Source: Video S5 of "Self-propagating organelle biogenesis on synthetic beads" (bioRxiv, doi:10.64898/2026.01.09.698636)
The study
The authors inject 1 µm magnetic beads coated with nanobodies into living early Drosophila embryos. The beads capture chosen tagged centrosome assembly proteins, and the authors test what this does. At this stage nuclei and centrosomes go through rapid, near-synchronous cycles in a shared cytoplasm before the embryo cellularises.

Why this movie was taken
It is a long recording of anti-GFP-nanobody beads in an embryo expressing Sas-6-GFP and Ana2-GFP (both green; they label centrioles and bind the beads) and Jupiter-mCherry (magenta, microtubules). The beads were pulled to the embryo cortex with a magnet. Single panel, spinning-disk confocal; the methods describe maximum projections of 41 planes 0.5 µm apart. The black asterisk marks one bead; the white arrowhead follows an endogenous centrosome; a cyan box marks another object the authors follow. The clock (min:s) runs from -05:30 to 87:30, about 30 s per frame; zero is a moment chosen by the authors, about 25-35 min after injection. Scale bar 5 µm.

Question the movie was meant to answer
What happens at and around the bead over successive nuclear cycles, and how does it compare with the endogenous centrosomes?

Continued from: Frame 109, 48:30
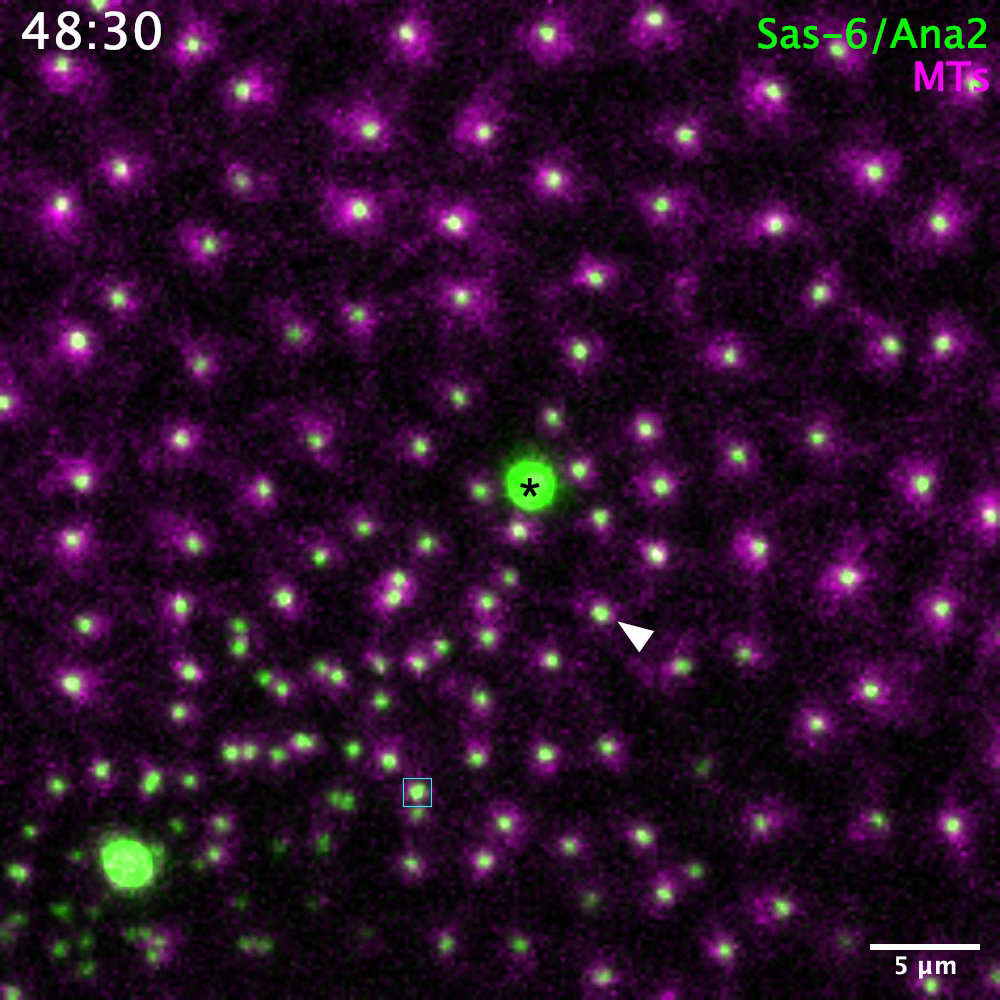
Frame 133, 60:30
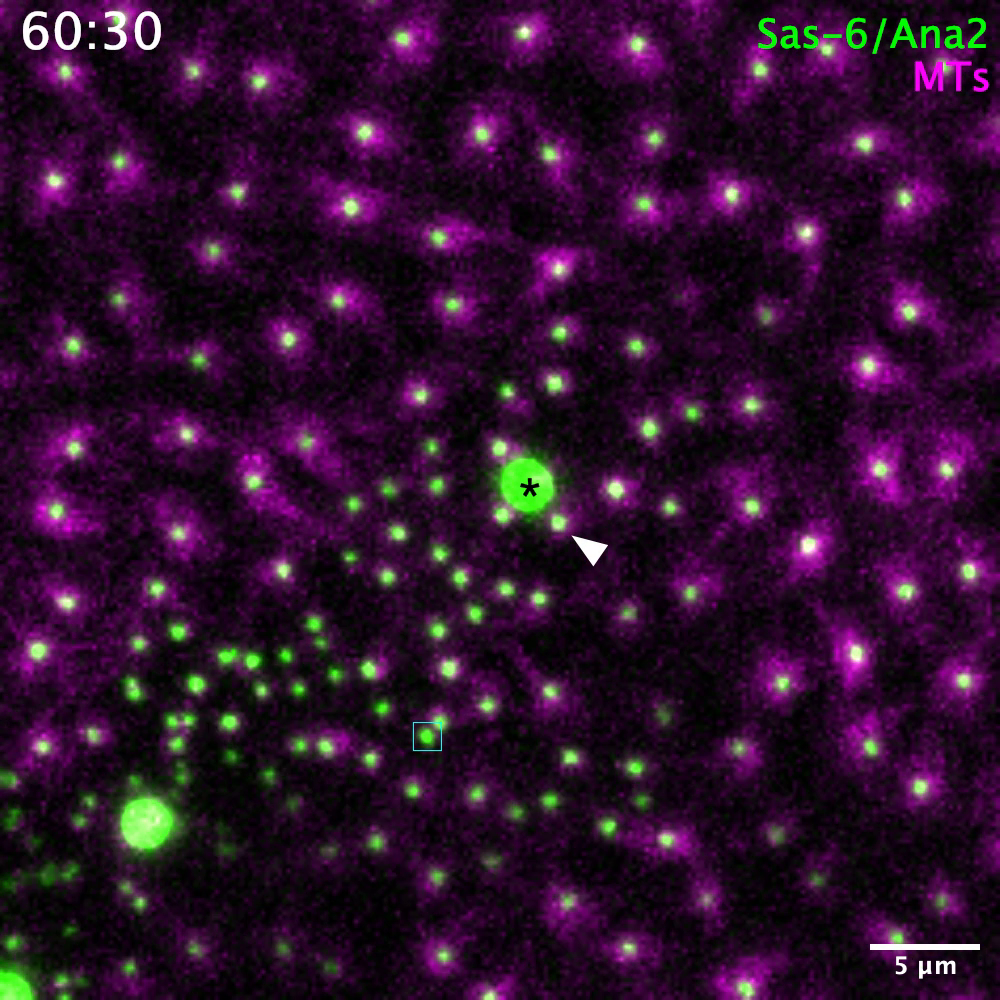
The embryo stays in one long interphase, now 24 min after the NC13 anaphase with no spindle anywhere, which makes NC14 close to certain. In normal embryos, loss of the Cdc25 phosphatase Twine lets Cdk1 activity fall here (PMC7162543). Endogenous centrosomes keep their asters, and by 60:30 several away from the beads look broader or drawn out into streaks. These may be microtubules extending along nuclei, as known from cellularising embryos.

The bead-derived bodies diverge from them. Many close pairs have loosened into spaced single dots, so they part slowly rather than not at all. Jupiter signal weakens on many dots between the beads, and the boxed body loses most of its aster by 58:30 while staying bright for Sas-6/Ana2. Without a nucleus they probably retain little pericentriolar material.

I see no new synchronous round of splitting, consistent with splitting requiring mitotic exit. The arrowed centrosome comes within about 2 µm of the asterisked bead, but its neighbours shift similarly, suggesting cortical flow relative to the bead rather than attraction.

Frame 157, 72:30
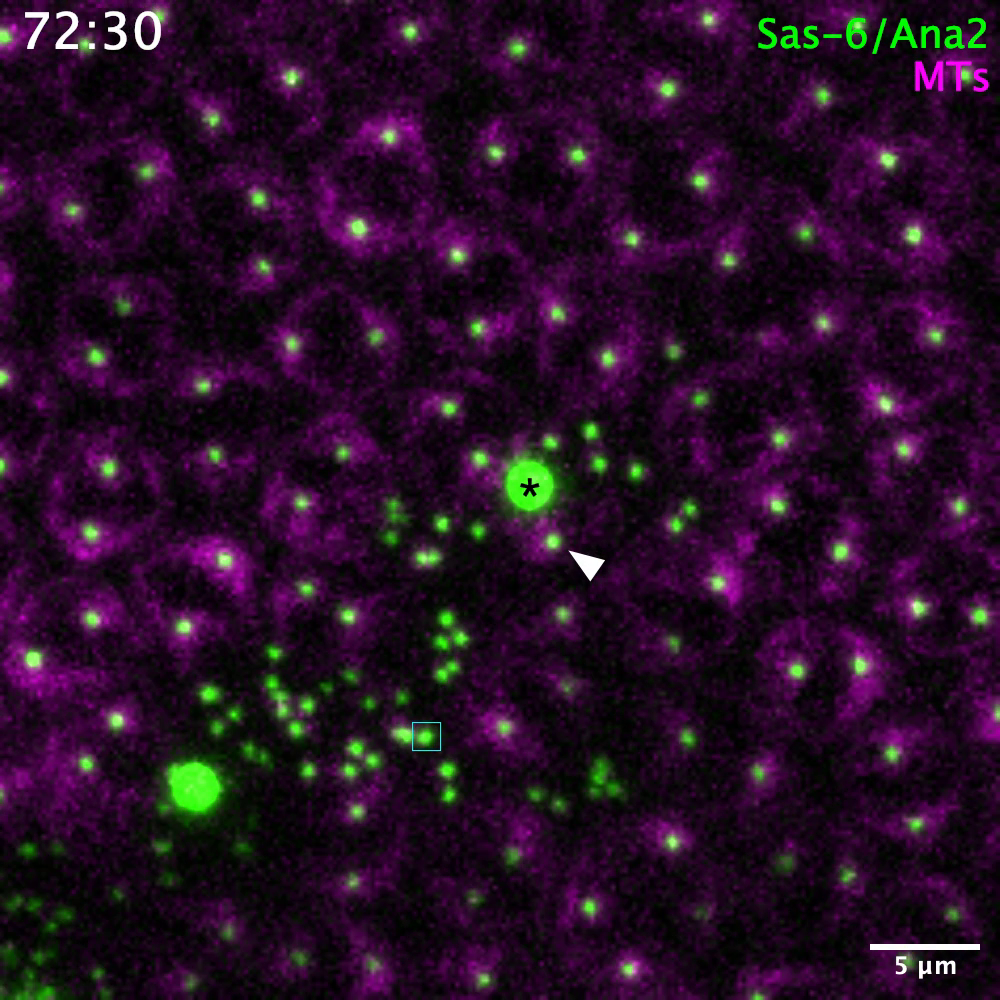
The endogenous centrosomes reorganise their microtubules around nuclei, as expected at cellularisation. Their compact asters begin spreading into arcs by about 66:30. By 70:30 many Jupiter-labelled rings about 5 µm wide enclose dark, nucleus-sized spaces, typically with two Sas-6/Ana2 dots per ring. These are probably the perinuclear baskets known from cellularising embryos, seen end-on in projection. With no spindle 36 min after NC13 anaphase, they make NC14 secure.

The bead-derived bodies build no such rings. Almost all their microtubules fade by 68:30, and the boxed one stays bright for Sas-6/Ana2 but bare. The bodies gather into tight clumps of about three to six between the nuclei, so the loosening I noted at 60:30 was temporary. Without asters to hold them apart, they are probably pushed together by swelling nuclei or ingrowing membranes, though neither is labelled.

The arrowed centrosome keeps an aster about 2.7 µm from the asterisked bead, so proximity to the bead does not suppress it.

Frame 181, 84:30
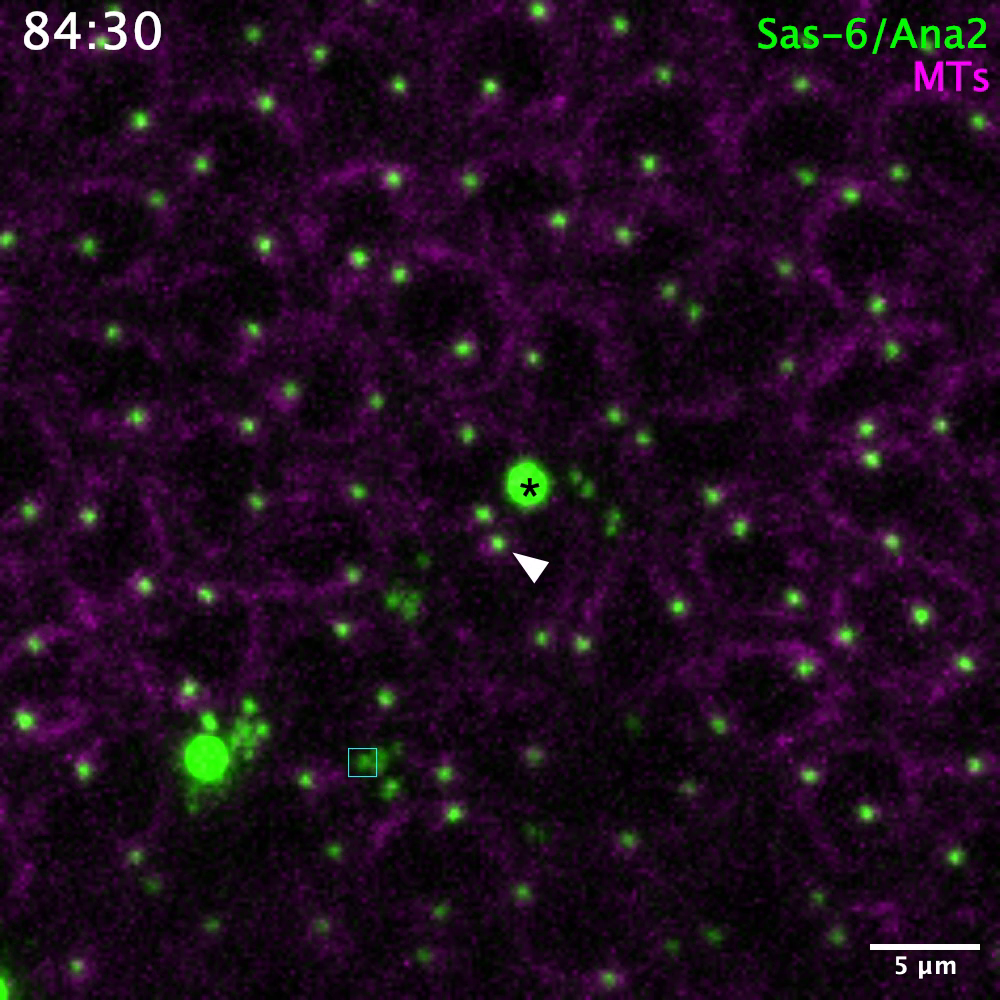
The embryo advances through NC14, with endogenous centrosomes beginning to draw closer in pairs as their microtubules spread out. Nearest Sas-6/Ana2 partners that sat about 3.5 µm apart near 75:00 are typically about 2.5 µm apart at 84:30. Most of this happens after 80:00, and about three in ten dots now lie within about 2 µm of a neighbour. They probably gather at the apical face of each nucleus, as in normal cellularisation. Their Jupiter-labelled asters shrink steadily and are mostly gone by about 80:30, leaving thin arcs around dark, probably nuclear spaces. Microtubules may now run basally as baskets elongate, though Jupiter bleaching could contribute.

The bead-derived bodies stay bare and are still being herded. Clumps merge into a tight group by 80:30, which closes from nearly 5 to about 2 µm from the single bead, probably by passive crowding between nuclei. The boxed body dims sharply between 80:30 and 82:30, and other clumps fade while neighbouring endogenous dots persist. That difference argues against bleaching alone; the bodies are probably being displaced deeper or losing cartwheel protein. Its earlier recovery makes permanent loss uncertain.

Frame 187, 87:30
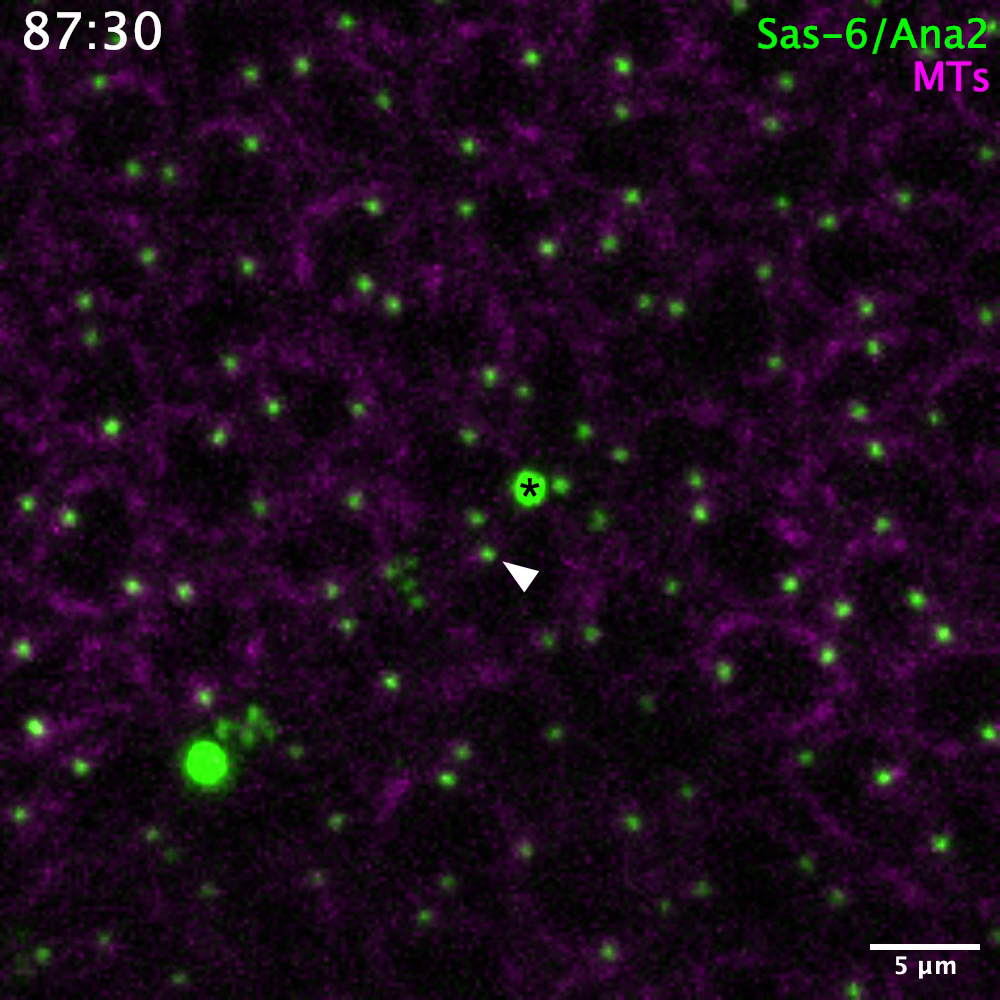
The embryo stays in NC14, with no new splitting round or spindle 51 min after NC13 anaphase. Endogenous Sas-6/Ana2 dots go on drawing together, with typical partners about 2 µm apart at 87:30, though fewer than half of the dots are this close to a neighbour. Only faint Jupiter-labelled arcs remain around the probable nuclei.

The bead-derived bodies continue to disappear unevenly. The boxed body is barely detectable by 86:00, and its neighbours are gone by 87:30, while the clumps at the single bead and near the arrowed centrosome persist without visible asters. Displacement in depth now looks the likelier cause: the bead at the field's edge shrinks and vanishes within about a minute without leaving the field, and the asterisked bead's bright area falls by nearly half while the single bead keeps its size. Solid beads cannot disassemble, so cellularisation is probably moving material through the imaged depth. Cartwheel loss from the bodies is not excluded.

The arrowed centrosome and its partner remain paired beside the asterisked bead. Over the movie, bead-derived bodies thus split repeatedly in step with mitotic exit, but only nucleus-associated centrosomes sustained organised microtubules in NC14.

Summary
The early fly embryo cycles its centrosomes in a shared cytoplasm. Endogenous centrosomes repeatedly separated, became spindle poles and split at mitotic exit. Anaphases fell near 02:00 (NC10), 11:00 (NC11), 22:00 (NC12) and 36:30 (NC13), followed by a long interphase, almost certainly NC14. There their asters spread into rings around probable nuclei by 70:30, as known from cellularising embryos.

A few beads loaded with Sas-6/Ana2 carried microtubules from the start, and several released Sas-6/Ana2 dots with small asters, clearly between 02:30 and 19:00. These bodies lost microtubules in mitosis, regained them at exit, and split. The boxed lineage split at four successive exits, near 04:30, 12:30, 24:30 and 42:00. Such behaviour probably reflects centriole duplication and disengagement under cytoplasmic cell-cycle control. Without nuclei they formed no clear spindles, but beside a nucleus a few joined as extra poles (09:00, 33:00). In NC14 they became bare, clumped between nuclei and partly faded, probably through displacement in depth, though loss of cartwheel protein remains possible.

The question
Largely answered for behaviour, not for origin. Some beads organise microtubules and shed bodies that then behave much like centrioles: compare the caps at -05:30, departing bodies at 02:30-08:00, pairs at 13:30 and the crowd at 48:30. They follow the same cycle as endogenous centrosomes, but often split slightly later, part less, keep weaker asters, build no spindles alone and lose their microtubules in NC14 (68:30-87:30).

The movie does not show a body being assembled, because bead glare hides the surface. Repeated release from several beads favours assembly over capture, but neither is proven. Companion recordings of other Sas-6/Ana2 bead embryos show bodies appearing around several beads, while beads loaded with GFP-Plk4 instead mostly stay without asters of their own; this also favours assembly. Centriole structure, pericentriolar material and DNA are unlabelled. This movie is one embryo, and some bodies drift in from outside the field.

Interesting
1. Most bead chains stayed inactive despite bright Sas-6/Ana2, while a few beads produced many bodies. Assembly may need a rare initiating event or another factor, such as Plk4 or Asl. The inequality is clear early on, but the chains left view by about 25:00; its cause is a guess. Test by imaging Plk4 or Asl on beads, and varying bead loading and clustering.

2. Free bodies lost microtubules just as endogenous centrosomes strengthened for mitosis (19:00, 34:30). They may retain little pericentriolar material, or compete poorly with spindles for tubulin. The pattern is fairly secure, the mechanism uncertain. Test with Spd-2 or Cnn reporters, and ask whether bodies still dim when spindle assembly is blocked.

3. Bodies near a nucleus acted as extra poles twice: one in an NC11 spindle (09:00-11:00), and a probable captured pair in an NC13 spindle (33:00) that was drawn back to one axis by 36:00. Overexpressed Sas-6/Ana2 particles can also form poles (PMC7328145). I am fairly sure of the extra poles, less sure of the NC13 pair's bead origin, and unsure whether such spindles are delayed. Test with histone and kinetochore markers across many such spindles.

